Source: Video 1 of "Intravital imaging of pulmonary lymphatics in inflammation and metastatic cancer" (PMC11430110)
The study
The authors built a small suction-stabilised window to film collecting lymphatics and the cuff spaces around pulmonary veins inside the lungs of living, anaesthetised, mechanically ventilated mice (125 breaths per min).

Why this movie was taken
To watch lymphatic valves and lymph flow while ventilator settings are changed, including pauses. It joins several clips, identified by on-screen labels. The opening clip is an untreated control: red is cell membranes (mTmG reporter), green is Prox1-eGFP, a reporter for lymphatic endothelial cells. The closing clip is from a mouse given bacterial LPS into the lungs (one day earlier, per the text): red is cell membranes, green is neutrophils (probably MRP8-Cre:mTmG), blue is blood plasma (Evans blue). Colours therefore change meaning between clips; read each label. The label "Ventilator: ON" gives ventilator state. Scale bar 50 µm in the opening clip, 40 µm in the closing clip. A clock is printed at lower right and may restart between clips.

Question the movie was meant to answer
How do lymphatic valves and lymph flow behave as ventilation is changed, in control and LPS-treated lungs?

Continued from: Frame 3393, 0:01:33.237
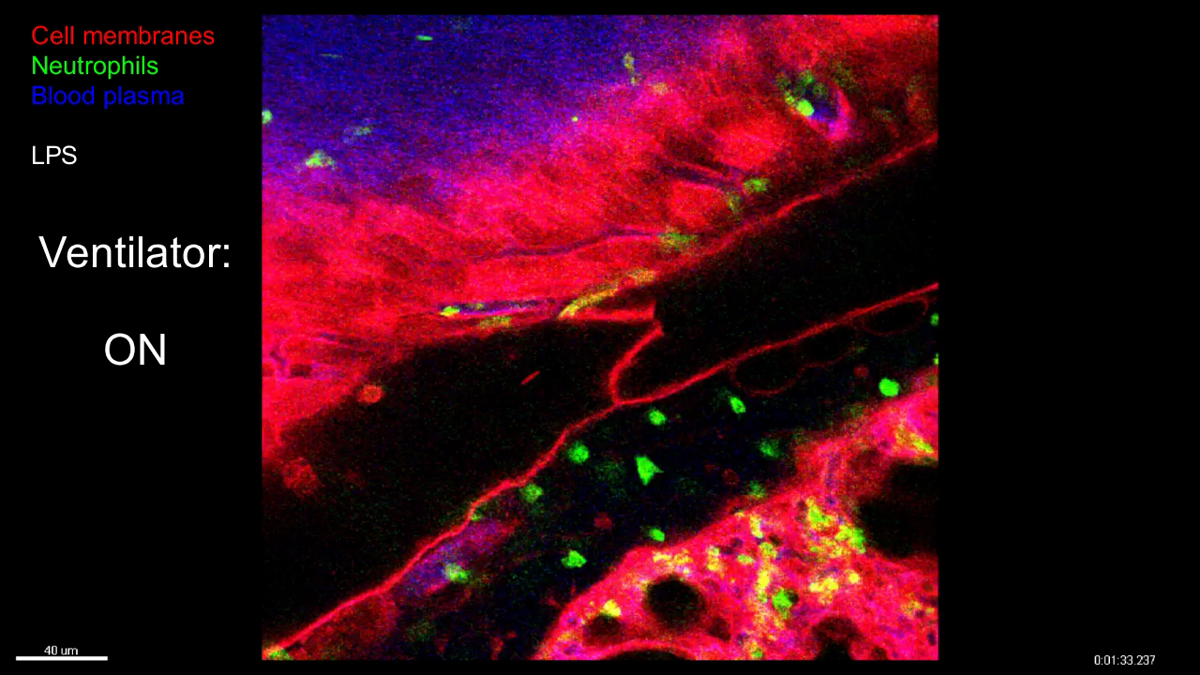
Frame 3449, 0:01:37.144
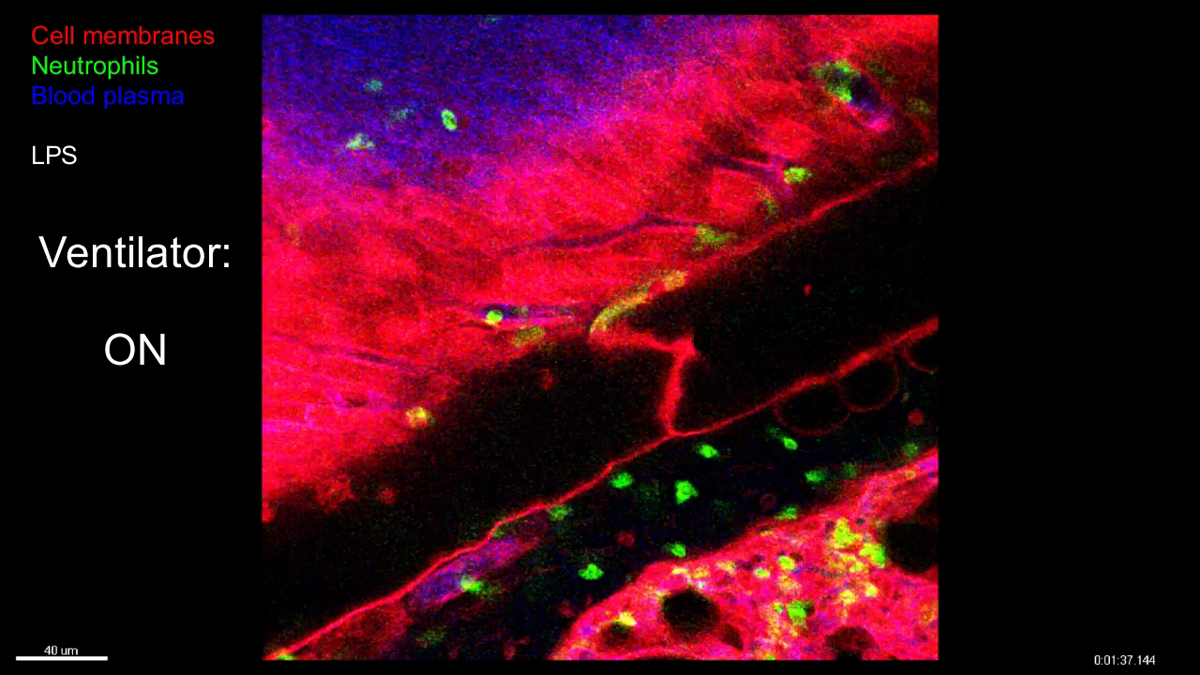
The LPS-inflamed lung's lymphatic valve keeps switching with ventilation, and a few leukocytes still pass downstream. The lower leaflet becomes more upright by 1:34.0. A narrow gap remains at 1:34.4, and the tips press together at 1:35.2 and 1:36.0. At 1:36.4 the lower leaflet leans strongly downstream, with tips touching or barely apart, then the valve seals again by 1:37.1.

The strongest lean coincides with the largest air space and a narrowed cuff, so my earlier pairing of large air space with sealing does not hold. Tidal strain may therefore push lymph forward in that phase, or leaflet lag may vary the match.

A membrane-labelled body lies about 30 µm beyond the tips at 1:36.0 and progressively farther at 1:36.4 and 1:37.1. If it is one cell, it drifts forward at roughly 20–25 µm/s, slower than during the main pulse, even though the valve is sealed in two of these views. Brief openings between views probably sustain this, but crossing was not seen. Cuff neutrophils still move only with the tissue.

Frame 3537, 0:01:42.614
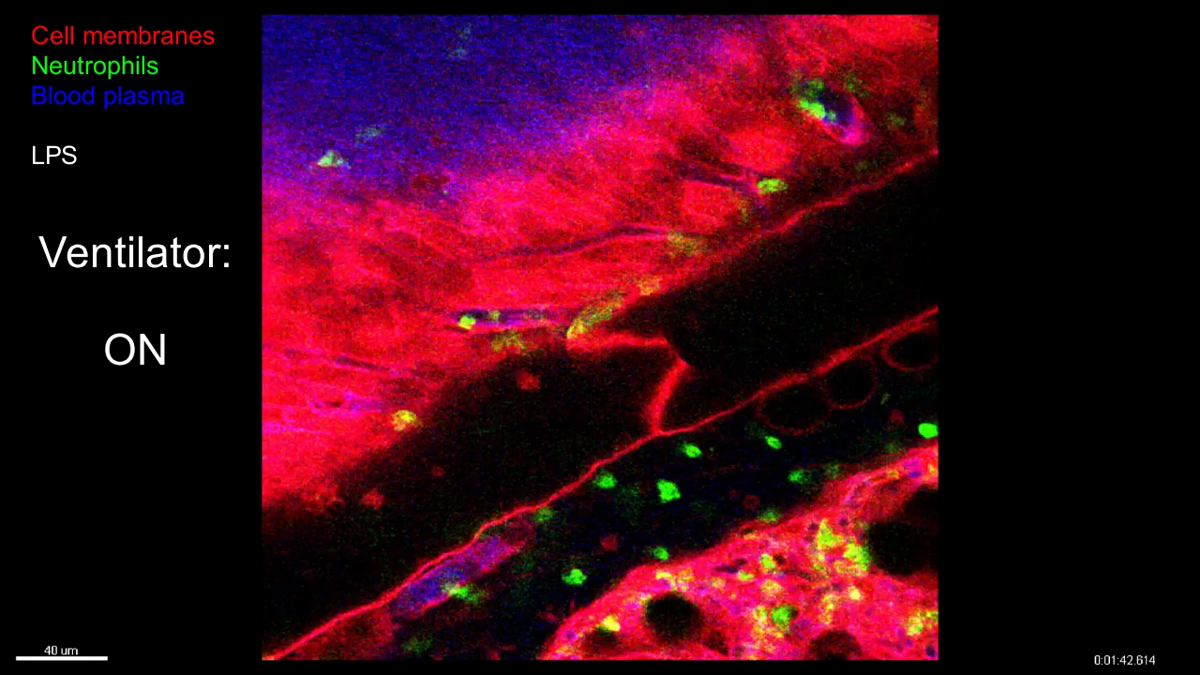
The LPS-inflamed lung's lymphatic valve flexes both ways while its leaflet tips stay together, probably because the emptied trunk gives too little forward pressure to part them widely. The lower leaflet leans downstream at 1:37.9, returns to the upright sealed form by 1:39.1, and leans again at 1:40.7 and 1:42.6. Between these leans, at 1:41.4, both leaflets bow strongly upstream with long contact, so closing back-pressure still peaks from time to time. No clear gap appears, though openings shorter than about 0.4 seconds could be missed.

The lean at 1:37.9 comes with a strongly narrowed cuff and larger air spaces, whereas at 1:42.6 the cuff is almost as wide as in sealed views. Tidal strain therefore cannot account for every lean; vein motion or leaflet lag probably contributes.

The drifting body downstream is farther from the tips at 1:37.9, at roughly 30 µm/s if it is the same one, and then disappears, so residual forward flow seems likely. A round cell upstream stays near the vein-side wall, probably adherent. Vein neutrophils keep changing position, while cuff neutrophils retain their arrangement.

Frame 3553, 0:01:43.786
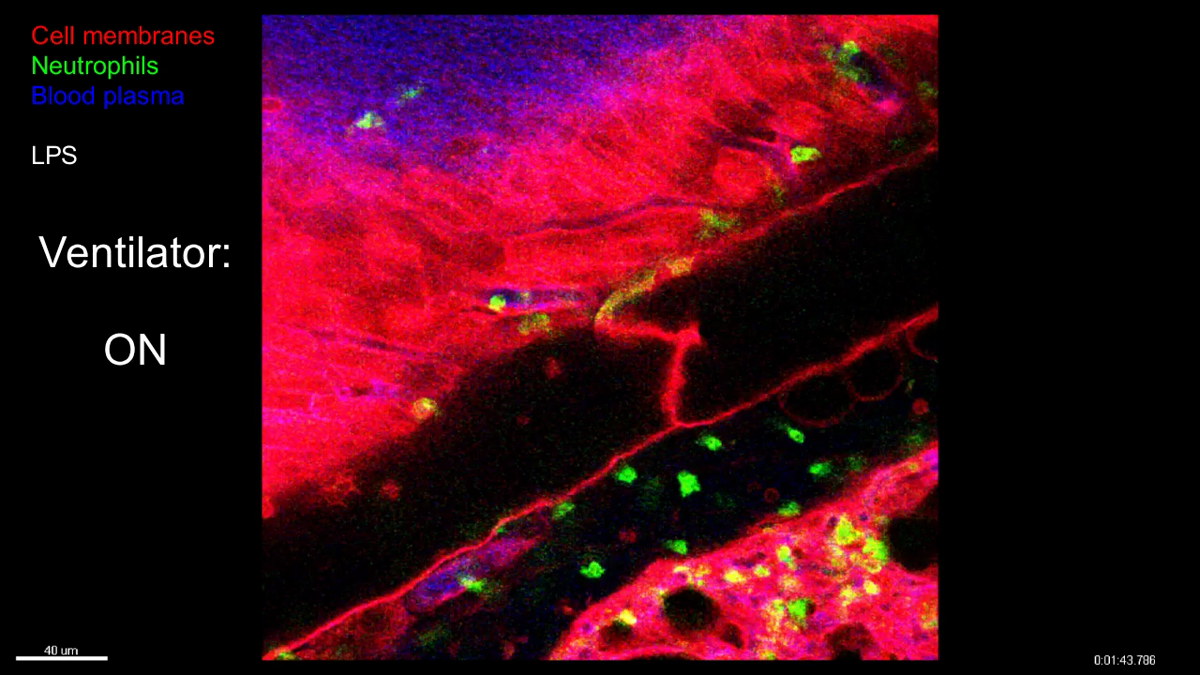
The LPS-inflamed lung's lymphatic valve closes within about 0.4 seconds and is sealed in each remaining view, so forward pressure from the emptied trunk is probably low. At 1:42.6 the lower leaflet leans downstream with tips touching or barely apart. By 1:43.0 it stands upright with tips pressed together, at 1:43.4 it tilts slightly upstream, and it is upright again at 1:43.8.

The seal at 1:43.0 accompanies a strongly narrowed cuff and large air space, much as the strong lean did at 1:37.9, while later sealed views have a wide cuff. The same lung position can therefore go with opposite valve states, so trunk filling, vein motion or leaflet lag must also matter.

No new cells pass, and the round upstream cell keeps its place, supporting adhesion.

A pair of vein neutrophils, if the same cells, shifts only a few micrometres relative to the vein wall. My statement that vein neutrophils keep changing position was too general: some are probably arrested or rolling very slowly.

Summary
The lung's collecting lymphatic carries fluid and leukocytes through one-way valves, whose leaflets open and seal with pressure from either side. In the control, the valve was open in about a quarter of ventilated views, partly in step with septal movement. It stayed narrowly open for about nine seconds of the pause (from 0:38) and resealed at about 0:48. In the first LPS-inflamed lung, the leaflets mostly bowed upstream and sealed during ventilation but opened regularly, and leukocytes went through (0:20.6, 0:25.7). During the pause (from 0:41.8) the leaflets stood straight, yet a cell still moved toward the valve in steps (0:58.6 to 1:00.2). The bow returned at 1:03.3 with ventilation.

In the second LPS field, single leukocytes passed during ventilation (0:36.2, 0:43.2). The valve kept opening and closing with the ventilator off (1:01.6 to 1:20.7). Many leukocytes entered from upstream at 1:12.9, and one neutrophil crossed between 1:14.9 and 1:15.3. Ventilation returned at 1:21.1 and the lumen had largely emptied by 1:30.9, with wide openings still at 1:28.6 and 1:30.1 and little opening afterwards. Tidal strain probably moves the valve during ventilation. Heartbeat or vein contraction may sustain it during pauses. Cuff neutrophils moved mainly with the tissue.

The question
The movie answers partly. In LPS-treated lung, valve cycling and forward lymph flow occur both with and without ventilation. Flow is pulsed in both states: cells wait behind sealed leaflets, then go through within about 0.4 seconds (1:26.2 to 1:26.6), and during the pause look stretched when the lower leaflet leans downstream (1:16.0, 1:18.8) and round when it is sealed (1:13.3, 1:17.6). In control lung, ventilation probably drives the valve, since cycling stopped for nearly the whole pause. Control flow cannot be judged without luminal cells or tracer. Whether ventilation speeds flow in LPS lung, or LPS causes the independence, is unresolved: pauses are few, cell numbers vary, and most views skip breaths and heartbeats.

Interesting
1. Something other than the ventilator may pump the lymphatic in the LPS lungs. During both LPS pauses the tissue shifted repeatedly, about every 3 seconds in the first field and every 1.6 seconds in the second, where the vein wall's small vessel was broad when the valve sealed and thin when it opened (1:03 to 1:08). The control pause showed only steady drift. The intervals may be a faster heartbeat sampled slowly, or gasping. Confidence is low to moderate. Fast line scans with ECG, pacing and muscle relaxant could separate heartbeat, vein contraction and gasps.

2. Leukocytes arrived in a group, mostly lacking the neutrophil marker, although the cuff held many neutrophils and only one was seen to cross. This could mean pulsed release from upstream and selective entry or retention. I am fairly confident of the group, less so of selectivity. Labelling T cells, B cells, monocytes and dendritic cells, and repeating pauses, would identify the cells and test whether stopping ventilation triggers release.

3. Some vein neutrophils advanced at about 25 µm/s in the first LPS field, while a pair barely moved in the second (by 1:43.8). This suggests rolling and arrest on venous endothelium. Confidence is moderate for slow movement, low for mechanism. Faster tracking with selectin or integrin blockade would test it.

